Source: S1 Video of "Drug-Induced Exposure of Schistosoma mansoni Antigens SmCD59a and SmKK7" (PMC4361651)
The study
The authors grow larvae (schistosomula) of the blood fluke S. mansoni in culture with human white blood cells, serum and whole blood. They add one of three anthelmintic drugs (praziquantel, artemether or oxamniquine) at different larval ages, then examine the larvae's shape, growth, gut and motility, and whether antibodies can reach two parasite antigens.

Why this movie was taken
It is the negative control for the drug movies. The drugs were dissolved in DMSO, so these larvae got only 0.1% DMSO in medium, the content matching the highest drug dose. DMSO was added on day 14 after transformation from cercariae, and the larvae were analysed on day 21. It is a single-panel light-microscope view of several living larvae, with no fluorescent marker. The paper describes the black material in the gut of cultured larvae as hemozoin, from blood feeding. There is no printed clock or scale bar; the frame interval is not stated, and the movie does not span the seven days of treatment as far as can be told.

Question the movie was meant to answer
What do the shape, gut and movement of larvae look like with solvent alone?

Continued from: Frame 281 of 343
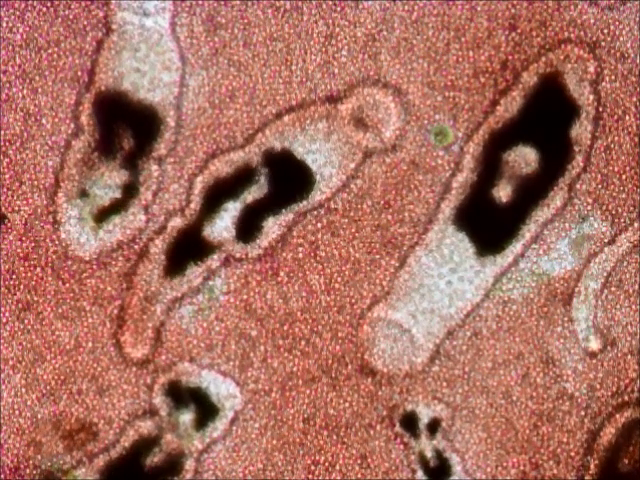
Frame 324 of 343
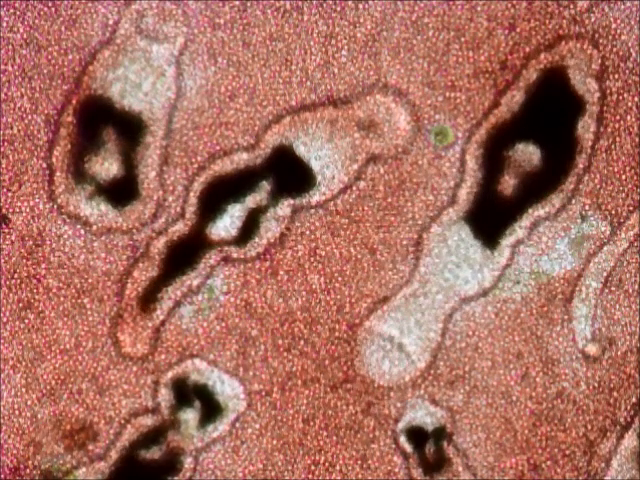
The larva beside the central one contracts strongly. Its forebody draws back until the rounded head comes into view, and its rear becomes a blunt sac, probably as longitudinal muscle shortens it. During a brief mid-interval waist its two gut limbs change places: the empty one abruptly shows hemozoin, while the one that had fed the hook breaks near its front, then rejoins to complete a ring. Refilling is possible, but so sudden a swap could also be the body rolling.

The central larva refills its tail gut. The front squeeze on the feeding caecum reopens early, then the rear plug lengthens steadily into a stem reaching almost to the tail tip, which fits another tailward load. The opposite caecum regains a faint link to the junction early, then parts from the front mass, leaving a small rear clump. That clump grows headward to about four times its area before it rejoins the front, so it is probably being filled from the junction: contents run tailward in one branch and headward in the other.

The large larva, long quiet, pinches a deep forebody waist late on, leaving a bulbous head end while its gut's head-facing end tapers: circular contraction, probably. The small larva's clumps fuse as its body shifts. Under solvent alone, strong movement and gut flow thus persist late in the movie.

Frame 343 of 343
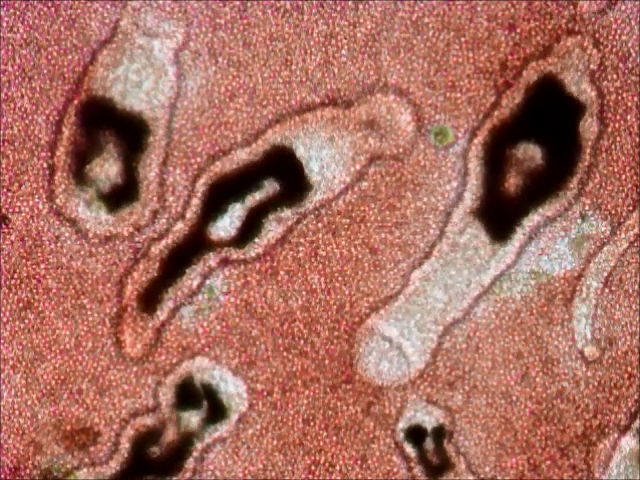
The large larva releases its forebody waist, so that pinch was another reversible contraction. Circular muscle probably relaxes early in the interval, leaving a smooth, even tube behind the oral sucker. Meanwhile the head-facing hemozoin first draws back tailward as the body narrows beside it, then advances late as a blunter lobe. The squeeze has probably moved onto the gut region and then eased.

The central larva smooths its flank folds, and its opposite caecum thickens and rejoins the front mass it had been cut off from. Both caeca again form a continuous ring, as they did early in the movie, while the rear stem stays filled.

The small larva's pigment separates again into paired clumps with a rear stem, and the lower neighbour's cap splits in two, through squeezing or tilt. The larva beside the central one mostly holds its ring.

The movie thus ends with a solvent baseline of intermittent, reversible contraction, filled guts shifting pigment without visible expulsion, and continuous body margins.

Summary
A schistosomulum digests blood in a forked, blind-ended gut inside a muscular body wall, and the black hemozoin left behind traces where gut contents move. Times are frame numbers, because the frame interval is unknown; the picture refreshes only about 80 times, so quick twitches could be missed.

The central larva smooths and refolds its flank as pigment along one caecum breaks and rejoins (1-38), then its other caecum parts and rejoins while the rear is pinched (38-77). It refills the tail gut (77-90), and pinches again until the caecal junction drains and a clump is trapped in the tail (100-175). The clump moves headward by 208. The caeca then fill and empty out of step (219-324), and the tail gut refills by 324. At 343 the caeca again form a ring with a filled stem.

In the large larva a gut constriction creeps from the tail end to the front of the pale island, over about a quarter of the body length (100-175), is held there as a waist (175-200) and is released by 208. A forebody waist follows (324-343). Body-wall muscle probably drives the waists and shortening, and gut-wall muscle the flow when the outline hardly changes.

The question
Largely answered for appearance and movement. With solvent alone, larvae have continuous margins and an elongated, flexible body with a rounded oral-sucker end. Their guts are filled with hemozoin, often as paired caeca around pale tissue (1, 343). Movement is intermittent and reversible, with waists, bending and shortening (77-108, 175-208, 324), separated by quiet spells (28). Gut pigment breaks and rejoins (19-38, 55-72, 151-208), so a gap in a single frame is not damage.

The paper's three late-treatment drug movies differ plainly. Praziquantel-treated larvae are shrunken and misshapen, artemether-treated ones mostly pale with little gut pigment, and oxamniquine-treated ones largely crumpled masses. Across 40 frames the area that gains or loses darkness equals about 44% of the dark area here, against about 10% in each drug movie, although one slender worm with artemether still bends. Frame intervals may differ, so these are not rates. Without timing, scale or solvent-free larvae, the movie gives no sizes or growth and cannot show that DMSO is harmless.

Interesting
1. The central larva's two caeca fill and empty out of step (19-28, 55-72, 233-324), and late on one branch seems to refill from the junction while the other feeds the tail (305-324). Each branch may have its own muscle control, and contents may circulate around the ring and mix. Moderately sure; tilt could mimic some changes. Test: volumetric imaging of gut muscle and pigment, with body-wall motion tracked.

2. Hemozoin runs both headward and tailward, sometimes with little change in body outline (85, 195-208, 271-281), and a constriction can travel headward (100-175). This could expose blood repeatedly to gut proteases before waste is expelled. Fairly sure of the two-way transport, unsure of its purpose. Test: follow fluorescent tracer and haemoglobin breakdown while altering gut-muscle activity.

3. Hemozoin stays out of the large larva's pale forebody even when forebody or gut is squeezed (183, 324-343). Adult schistosomes have a muscular sphincter between oesophagus and gut, and strong activity of the front gut precedes regurgitation [PMC3723592], which is rarely seen in culture [PMC4133383]. These larvae may already have a working sphincter that holds pigment back. Tentative; pressure may simply be too low. Test: muscle staining at this age and longer recordings of the oesophageal junction.

